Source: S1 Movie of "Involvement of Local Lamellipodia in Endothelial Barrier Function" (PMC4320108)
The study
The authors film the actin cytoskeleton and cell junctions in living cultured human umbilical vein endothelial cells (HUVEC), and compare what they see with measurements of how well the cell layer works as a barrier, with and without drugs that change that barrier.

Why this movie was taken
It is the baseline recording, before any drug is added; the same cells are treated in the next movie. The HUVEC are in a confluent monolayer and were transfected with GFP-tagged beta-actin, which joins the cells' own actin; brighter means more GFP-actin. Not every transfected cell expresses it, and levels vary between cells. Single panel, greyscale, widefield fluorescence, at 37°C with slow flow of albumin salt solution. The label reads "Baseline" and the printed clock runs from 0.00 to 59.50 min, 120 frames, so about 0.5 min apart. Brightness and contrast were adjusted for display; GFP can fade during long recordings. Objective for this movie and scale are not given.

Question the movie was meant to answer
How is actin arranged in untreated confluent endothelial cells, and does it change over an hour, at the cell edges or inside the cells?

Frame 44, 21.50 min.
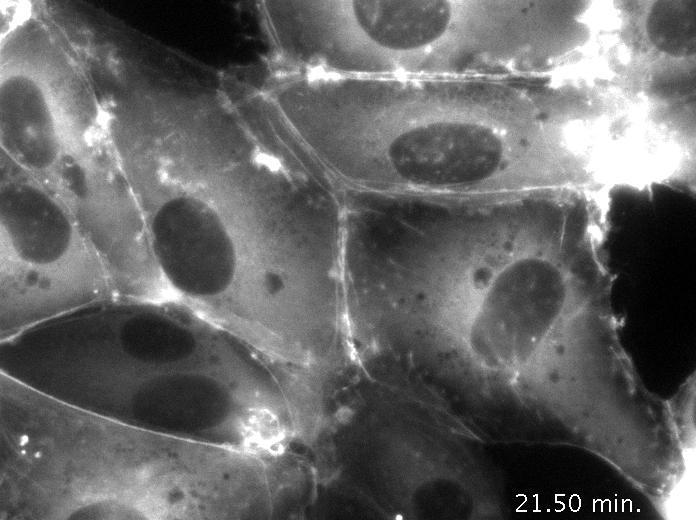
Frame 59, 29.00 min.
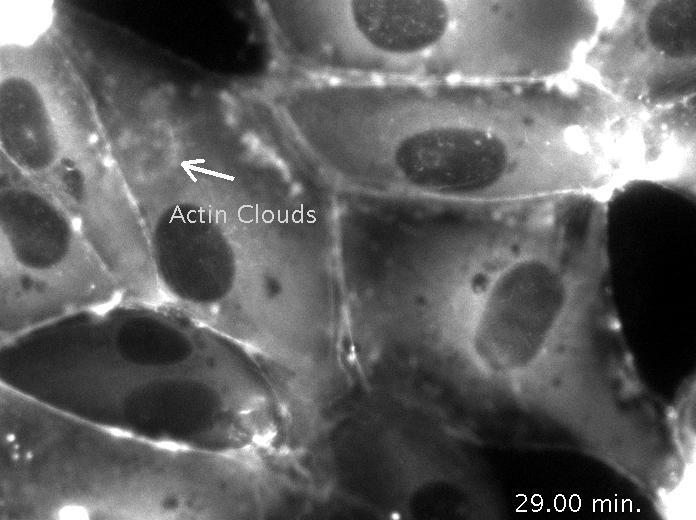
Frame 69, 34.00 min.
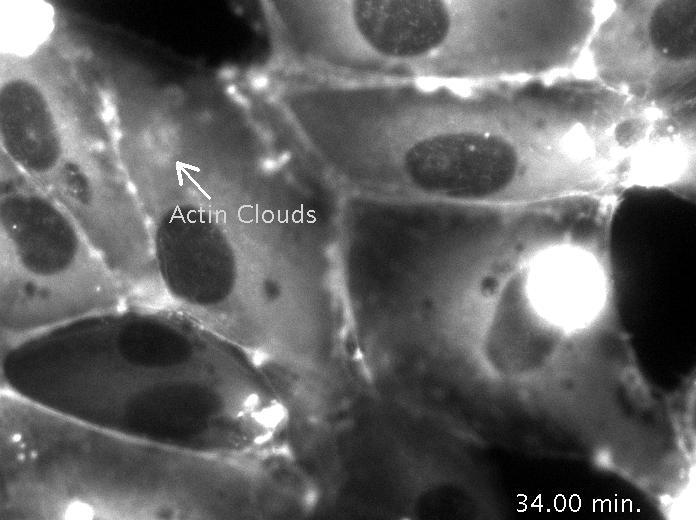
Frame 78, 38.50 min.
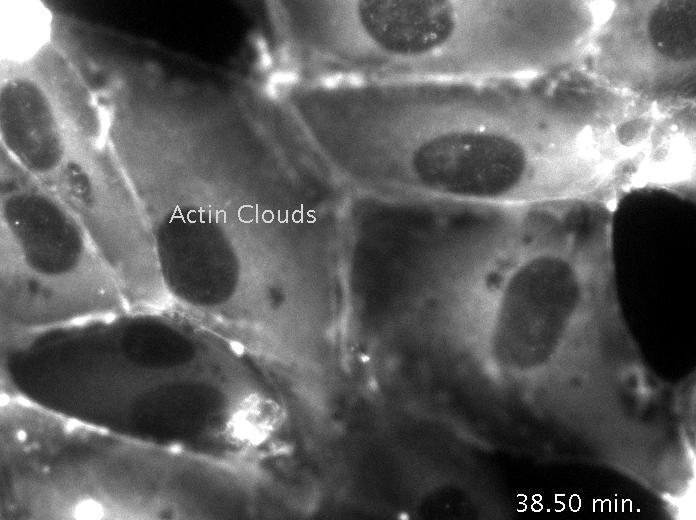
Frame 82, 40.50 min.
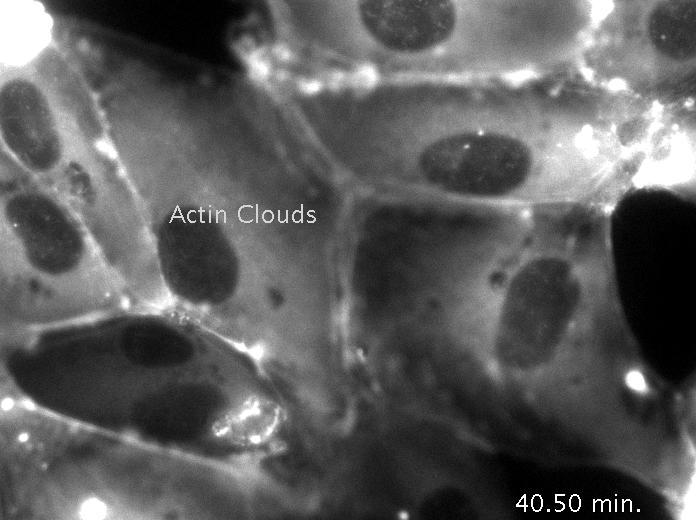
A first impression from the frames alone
The accidental focus shifts work as a crude depth section: clouds look ventral, the corner patch dorsal. Seen: the clouds are speckled when basal filaments are sharp (17-18.5 and 54-59.5 min) and hazy while basal filaments are soft (28.5-45.5 min). At 51 min the borders blur but the dim cell's corner patch and the mottled upper-right structure keep detail; at 52.5 min basal bundles sharpen and that patch becomes diffuse. Inference: clouds form on the lower cortex, whereas the corner patch stands high, as dorsal ruffles would. This may settle a question the notes left open, but event age and texture could also differ.

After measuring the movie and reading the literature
Focus slips suggest actin clouds lie low
Unplanned focus changes suggest that flickering actin "clouds" in one cell (five events) sit near the height of the lower actin fibres, and one frame suggests that a bright actin knot next door reaches higher, but the images cannot tell which face of the thin cell carries the clouds.

What is missing comes first. There is no depth stack or TIRF, no known focal step, and no marker on the upper membrane where the clouds form. Which face of the cell carries them is untested here.

In resting endothelial cells, patches and rings of actin ("clouds") flicker away from the cell edge. The first reader saw that their texture follows the focus of the movie. That pattern is there, in one cell and five events; the reading drawn from it is only partly supported.

Focus clearly moves. The stage hardly drifts (0.3 px or less), yet basal fibre contrast falls after about 23 min and recovers at 52 min, while a mottled structure at upper right does the reverse (rho -0.63). The paper's Methods say that focus on one microscope was sometimes reset by hand.

Across 56 frames, cloud sharpness follows the basal fibres (+0.77) and not the nuclear edge (+0.13), and opposes the mottled structure (-0.71). Inside events it follows the fibres in 4 of 5. One cloud softens at the step when the fibres soften (frames 51-52) while the nuclear edge hardly changes. In the next movie of the same cells, one speckled cloud is sharp beside stress fibres that the authors call ventral.

Several results go against a simple reading. In 2 of 5 events the nuclear edge follows the clouds better than the fibres do. The last event does not follow the fibres (-0.34), and its clouds are no sharper than those of the first although its fibres are much sharper. At frames 105-107 everything softens together. The fibres were measured in another cell.

The corner patch of the dim binucleate cell keeps detail at 51 min while nuclei, borders and fibres blur. That is one frame. Elsewhere the patch is also detailed when the fibres are sharp, does not trade with them (+0.21), and in some frame pairs blurs as they do. It is better called tall or changing in shape than simply dorsal. Ruffles, a rounded remnant and overlapping material all remain possible.

The layer test was repeated in none of the five other movies opened. Of the paper's figures only Fig 1 was viewed, with the text layer of S2 Fig; the passages read give clouds no height. Ventral actin waves are established by TIRF in other cells (PMC3206032), and dorsal ring ruffles are also well known. What remains new is an indirect, low placement of clouds in one cell. TIRF alternating with widefield, or a confocal stack during a cloud, would decide it.

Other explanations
(a) Clouds on the dorsal cortex of a thin lamella (0.4). For: other thin regions lose focus with the bundles too. Against: nothing in these pixels; untested.
(b) Texture set by event age or type, not focus (0.15 as main cause). For: the hazy events are smooth rings, texture softens with age in event 1, and cloud and bundle sharpness do not scale between events 1 and 5. Against: early frames of events 3 and 4 (0.39, 0.36) are already softer than those of events 1 and 5 (0.75, 0.71), and one cloud softens at the 51/52 step.
(c) Bleaching, noise or overlays (under 0.05). Against: overlays masked, noise subtracted, rho with mean brightness +0.08, and sharpness recovers when the image is dimmest.
(d) Patch is a rounded cell remnant, overlap or vesicle cluster, not dorsal ruffles (0.5). For: loops and shells, fixed site, brightness swings, detail in several planes. Against: none decisive.

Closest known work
Nearest opened: PMC3206032 (Case and Waterman 2011; passages read). TIRF shows spontaneous spots and waves of F-actin on the ventral membrane of U2OS, B16-F10 and primary fibroblasts, also visible by epifluorescence. Same: moving actin patches away from the cell edge, low in the cell. Differs: other cell types, depth measured directly. What is left as new is only an indirect low placement of clouds in one HUVEC. PMC5481797 and PMC4289068 (circular dorsal ruffles; abstracts in search results only): the rival identity. PMC4370635 (ventral F-actin rosettes expanding as waves in breast cancer cells; abstract only). PMC4320108 (source; passages read) names the clouds without a height. Not opened: the paper's reference 31 for "actin clouds" and the ventral-lamellipodia study by Martinelli; either may already state the height.

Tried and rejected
First sharpness maps were dominated by printed arrows and labels; redone with noise subtraction and arrow masking. A cloud-patch correlation of +0.78 (saturated pixels dropped) became -0.11 with a fine-contrast measure that keeps them, so neither value is firm evidence on the patch. Diagonal streaks at frames 94-102 as a possible upper layer: coherence 0.06-0.19 against 0.03-0.14 later, dropped. The S2 fine-contrast series is contaminated by printed arrowheads and was not used. No clear cloud in S10 frames 46-60 of the cell viewed. The S5 defocus frame blurs everything and shows no separate high layer.

